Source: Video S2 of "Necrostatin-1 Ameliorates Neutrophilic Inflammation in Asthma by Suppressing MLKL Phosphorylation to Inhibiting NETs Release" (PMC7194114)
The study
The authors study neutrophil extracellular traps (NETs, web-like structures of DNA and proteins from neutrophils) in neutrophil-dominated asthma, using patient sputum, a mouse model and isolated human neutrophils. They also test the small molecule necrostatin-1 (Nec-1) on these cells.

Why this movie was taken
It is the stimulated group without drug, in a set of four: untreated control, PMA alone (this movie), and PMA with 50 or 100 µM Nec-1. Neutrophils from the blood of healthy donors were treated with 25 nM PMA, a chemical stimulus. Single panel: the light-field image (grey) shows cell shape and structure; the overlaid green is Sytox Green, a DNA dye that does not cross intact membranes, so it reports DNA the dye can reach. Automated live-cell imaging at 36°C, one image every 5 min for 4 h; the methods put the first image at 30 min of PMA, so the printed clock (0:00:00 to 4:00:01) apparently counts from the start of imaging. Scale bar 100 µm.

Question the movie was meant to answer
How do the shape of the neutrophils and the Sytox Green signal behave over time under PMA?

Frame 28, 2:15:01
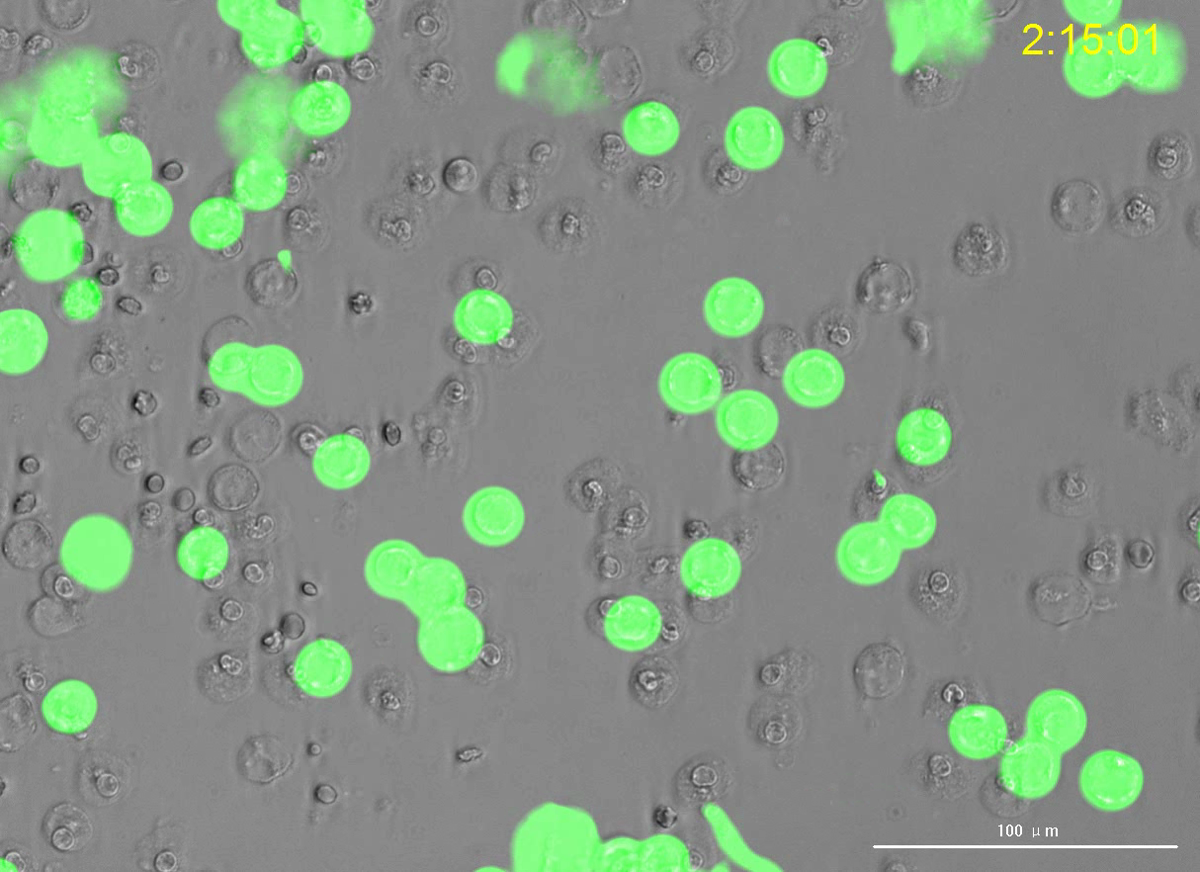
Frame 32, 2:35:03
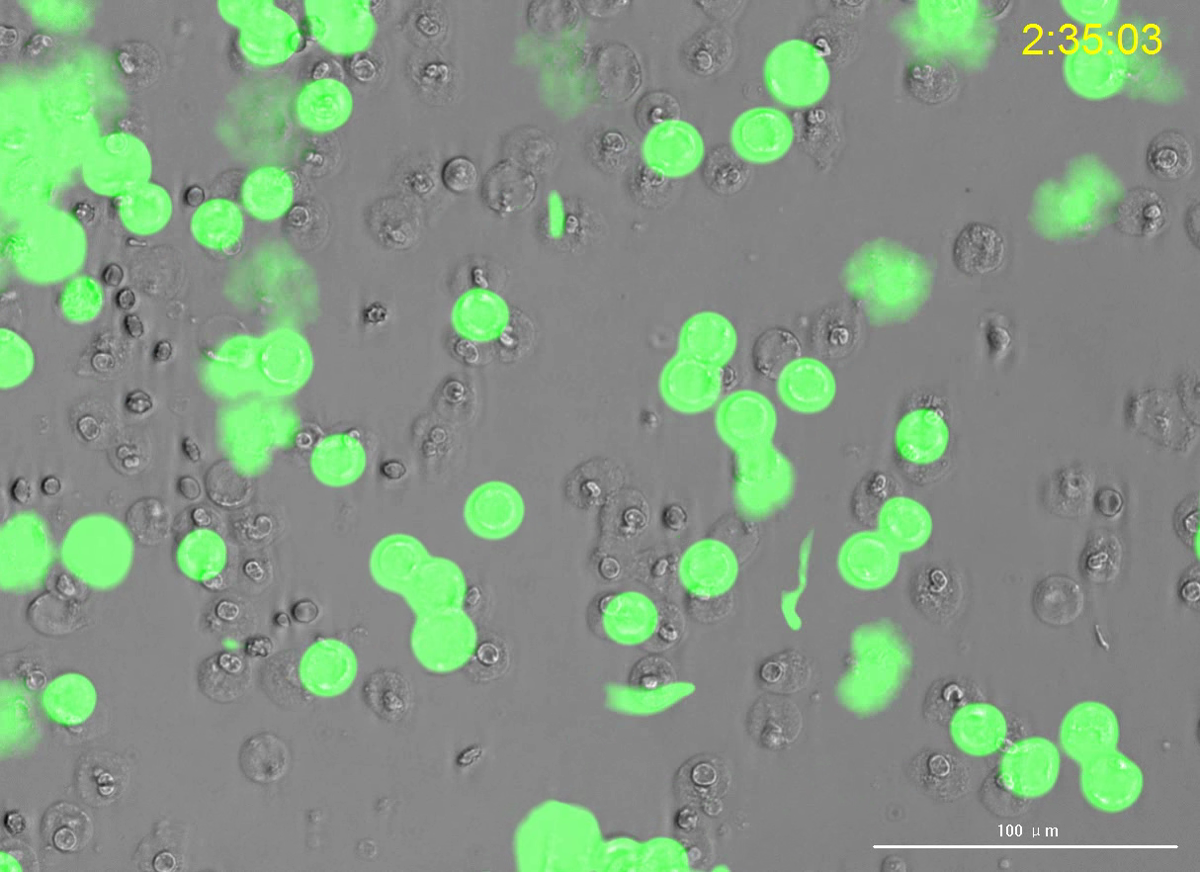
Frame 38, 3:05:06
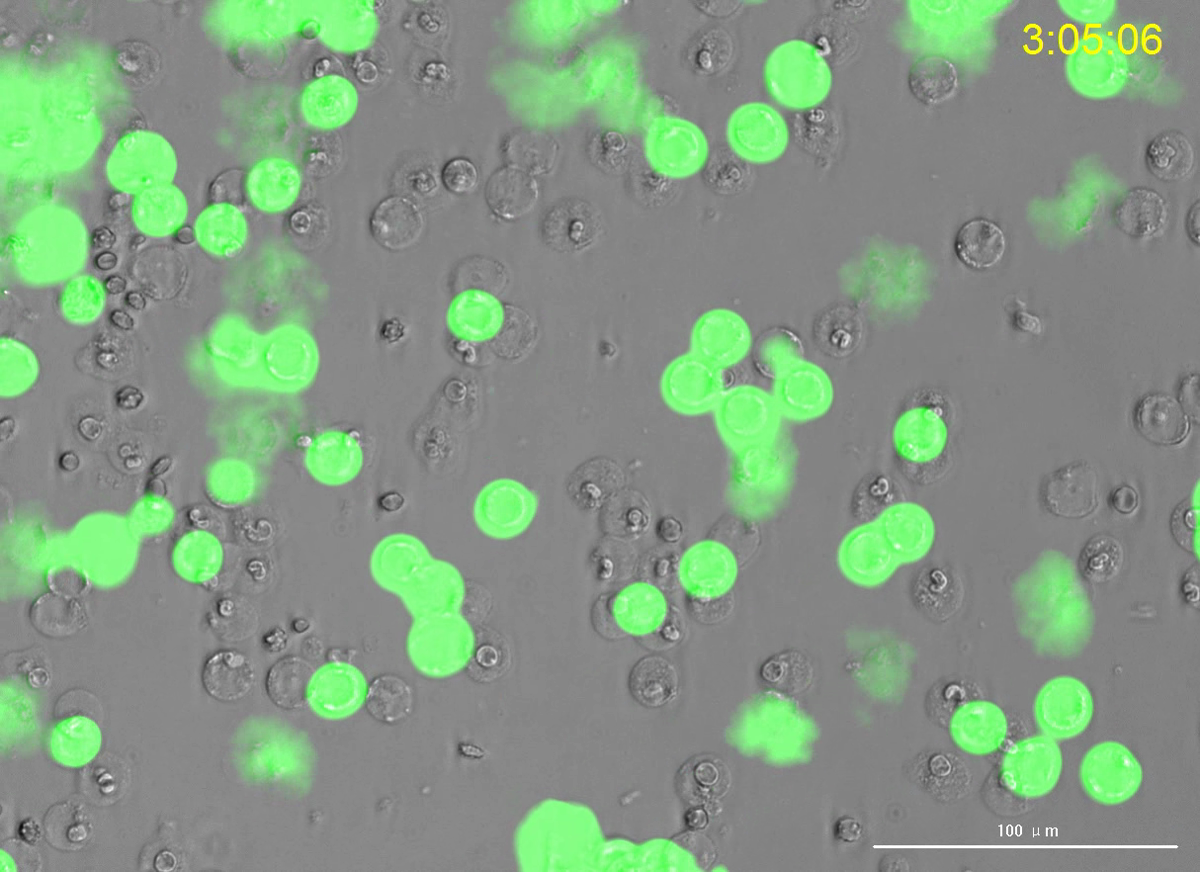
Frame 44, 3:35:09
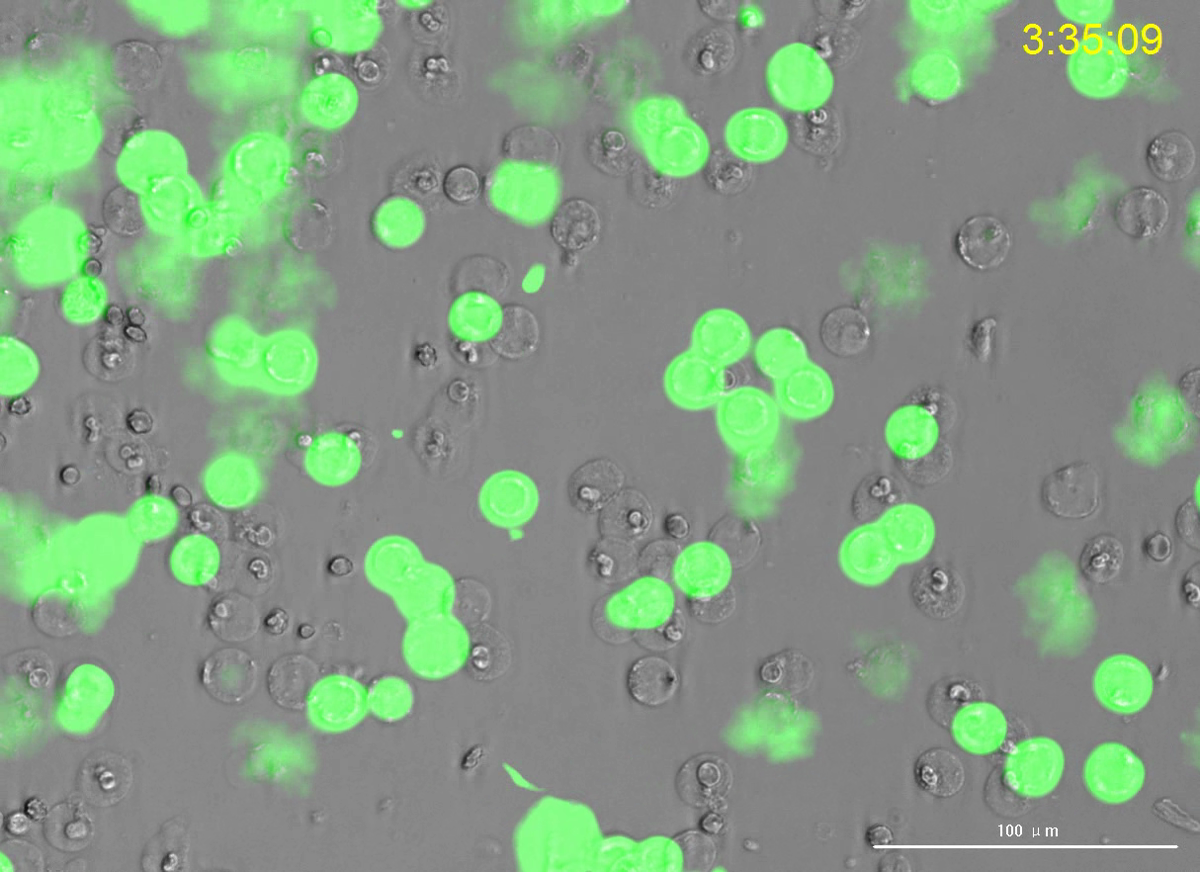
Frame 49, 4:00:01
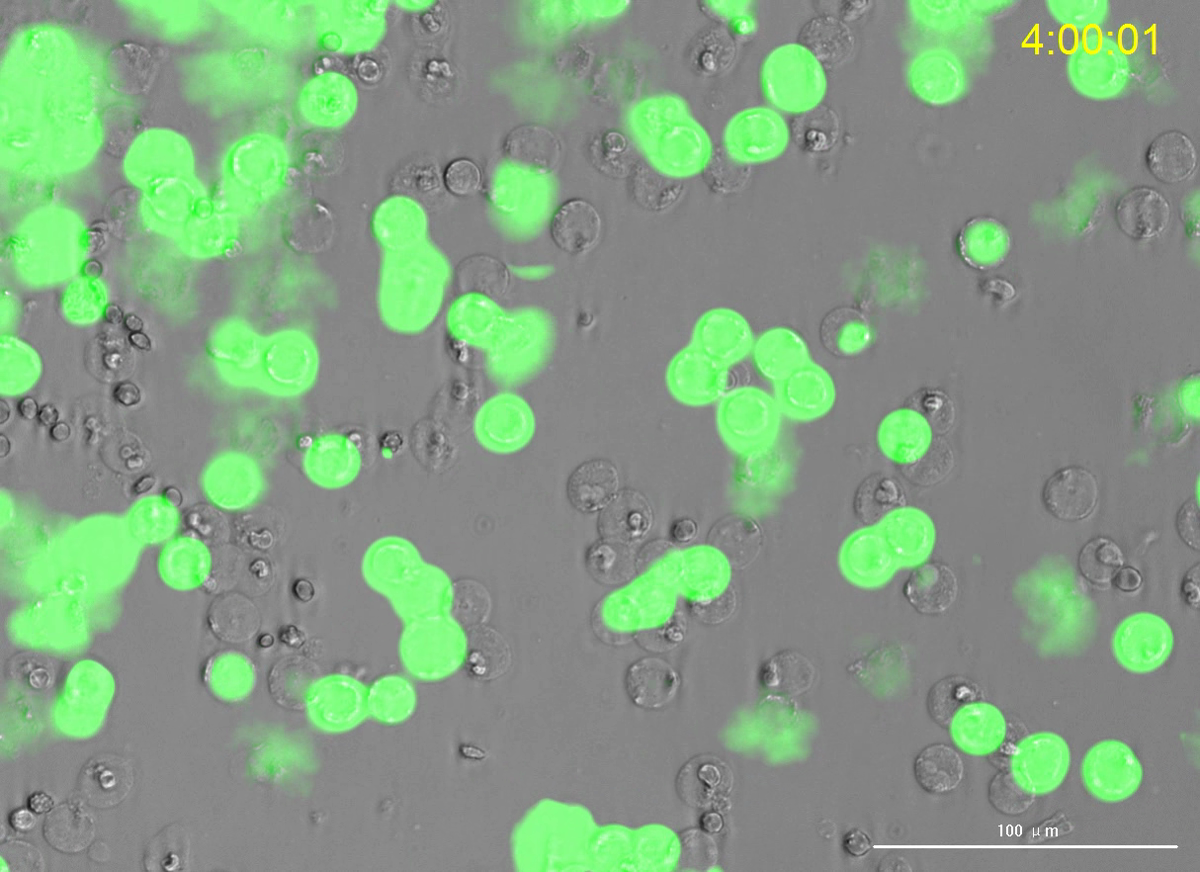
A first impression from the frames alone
Where Sytox first appears may predict the fate: edge crescents precede clouds, central glows usually precede confined staining. Several cells that burst show a Sytox crescent or patch at one edge one frame earlier: two between 2:15 and 2:35, and one at 3:45 that is a cloud by 3:50. Cells that stay compact (3:10 and about 3:35-3:40) begin with a faint central glow that brightens over 15-20 min. A local tear beside the chromatin could let the swelling DNA gel out. A diffuse, small-pore leak would stain chromatin in place without opening an exit. Breach geometry, rather than chromatin loosening alone, would then choose between NET release and retained death. There is at least one exception: a cell with central dye at 3:20 swells past its outline by 3:30. The link is inferred from few cells.

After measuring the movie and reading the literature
First dye position does not set neutrophil fate
In six of 21 scored neutrophils a patch of stained DNA bulged through one side of a mostly dark cell just before a DNA cloud formed, but in a drug-treated film six cells whose dye first appeared inside later pushed their DNA out of one side, so the first dye position is not a firm guide to whether DNA stays in.

A neutrophil making a NET must get its DNA through its outer membrane. The first reader proposed that the place where Sytox first enters tells which cells will release DNA (edge) and which will die with DNA inside (centre). The tests that could settle the mechanism (blind scoring, membrane marker, graded dextrans, permeant DNA dye, faster frames) cannot be run on this film.

The raw observation is there. Of 21 cells with placed outlines in the PMA movie, six first showed green at one side, 21-71% of it outside the outline; the core was nearly dark in five and half covered in one. Within one or two frames the whole cell was green, and all six made clouds. Eight began with a faint glow inside; seven stayed confined and one swelled out. Drifting strands touch these cells in 7% of cell-frames, too rarely to explain the set (p=0.0003), though one teardrop case is doubtful.

The interpretation is weaker. A patch outside the outline is DNA already leaving, so it is the start of the outcome more than a forecast. Seven further cells were stained all over at first sight and all made clouds, so position adds nothing there. And with 100 µM necrostatin-1, 6 of 58 faint interior-start candidates later pushed DNA out on one side: within one frame, stained pixels outside a fixed outline went from almost none to 179-977. None of six comparison cells had a clean sudden exit.

Evidence on the other side must be stated. 52 of the 58 showed no ejection, and none of 50 did clearly at 50 µM. The ejected DNA mostly stayed a compact globule, so these six refute 'an inside start means DNA stays in', but not 'an inside start rarely gives a cloud', which held in 7 of 8 PMA cells. The drug condition also differs. The control shows no recognised onset.

My reading is two membrane events, a slow leak and a sudden one-sided rupture, sometimes far apart and sometimes nearly together. Their cause is untested; chromatin swelling is the obvious candidate.

Both parts have precedents. Neubert et al. show a local rupture point driven by chromatin swelling; Trapalyzer's authors summarise permeabilisation before rupture. The source paper reports swelling, pores, rupture and fewer ruptures with the drug, but in the text, Figs 3 and 5 and Supplementary Fig. 1 I looked at, not dye-entry position or single-cell fate. What is left as new is small: the leak-then-ejection order in one drug film, and bright outside DNA beside a dark interior. Limits: few cells, unblinded, clipped overlay, 5-minute frames, one film per condition.

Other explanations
A. Breach geometry chooses fate (first reader), about 20%. For: under PMA 6/6 edge starts cloud and 7/8 interior starts stay confined; most Nec-1 interior starts stay in. Against: 6 ejectors of 58, 516,188, and the marker overlaps the outcome. Not tested by tear or pore imaging.
B. Captured strands or neighbour DNA, about 5% for the whole set. For: strands drift, and touch 7.2% of cell-frames; 285,275 carries a sharp teardrop. Against: rate too low (p=0.0003), host turns green within 1-2 frames in 6 of 6.
C. Chromatin state sets both traits (swollen bursts, compact is stained in place), about 35% as an added cause, compatible with the best explanation. For: PMA clouds spread, Nec-1 stained areas are small and nuclear-shaped, and ejected globules stay compact. Against: no direct evidence; chromatin before dye entry is unseen.
D. Right-censoring: real for three PMA interior starts (4-5 frames). Median follow-up in the Nec-1 films was 18.5-20 frames.
E. Clipping and bloom: real. By f49 comparison cells also exceed their outlines by 75-542 px where uncontaminated, so only sudden one-frame exits were counted.

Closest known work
Nearest: PMC6138659 (Neubert 2018, opened): PMA neutrophils; chromatin swelling ruptures the membrane at a local, partly predetermined point, often where the nucleus lies near the membrane. Same: focal exit. Different: chromatin and membrane dyes; passages read do not compare first Sytox position with retained or released fate, and no Nec-1.
PMC10285529 (Trapalyzer 2023, passages opened): summarises gradual membrane permeabilisation before rupture and defines permeabilised cells. Same: leak before exit. Different: other stimuli, no exit geometry.
PMC7132277 (Thiam 2020): not in the open collection, so not read.
PMC10657445 (NINJ1, seen only as search result): membrane permeabilisation controlled independently of known pore formers; not this geometry.
Left as new: only the pairing, in one Nec-1 film, of a slow inside stain with later sudden one-sided ejection, and the bright outside patch with a dark interior under PMA.

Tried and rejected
Simple new-green detection gave 445 hits, mostly drifting objects; replaced by stricter filters and galleries. First circle-fit run returned nothing; rerun in a check with several bad fits in crowded places, set by eye or left out. Automatic one-step-jump list in the Nec-1 films held passing strands and neighbours (e.g. 688,583; 506,518; 336,377), removed by eye. Fixed-outline exit test: comparison set had one strand-contaminated cell (336,377) and one poor fit (788,69). Soft/hard green ratio was not used: 0.85 in PMA and 0.42-0.54 in the Nec-1 films, but clipping and moving discs confound it. Not done: blind or second scorer; checking each of the 108 Nec-1 candidates by hand measurement; unclipped fluorescence.

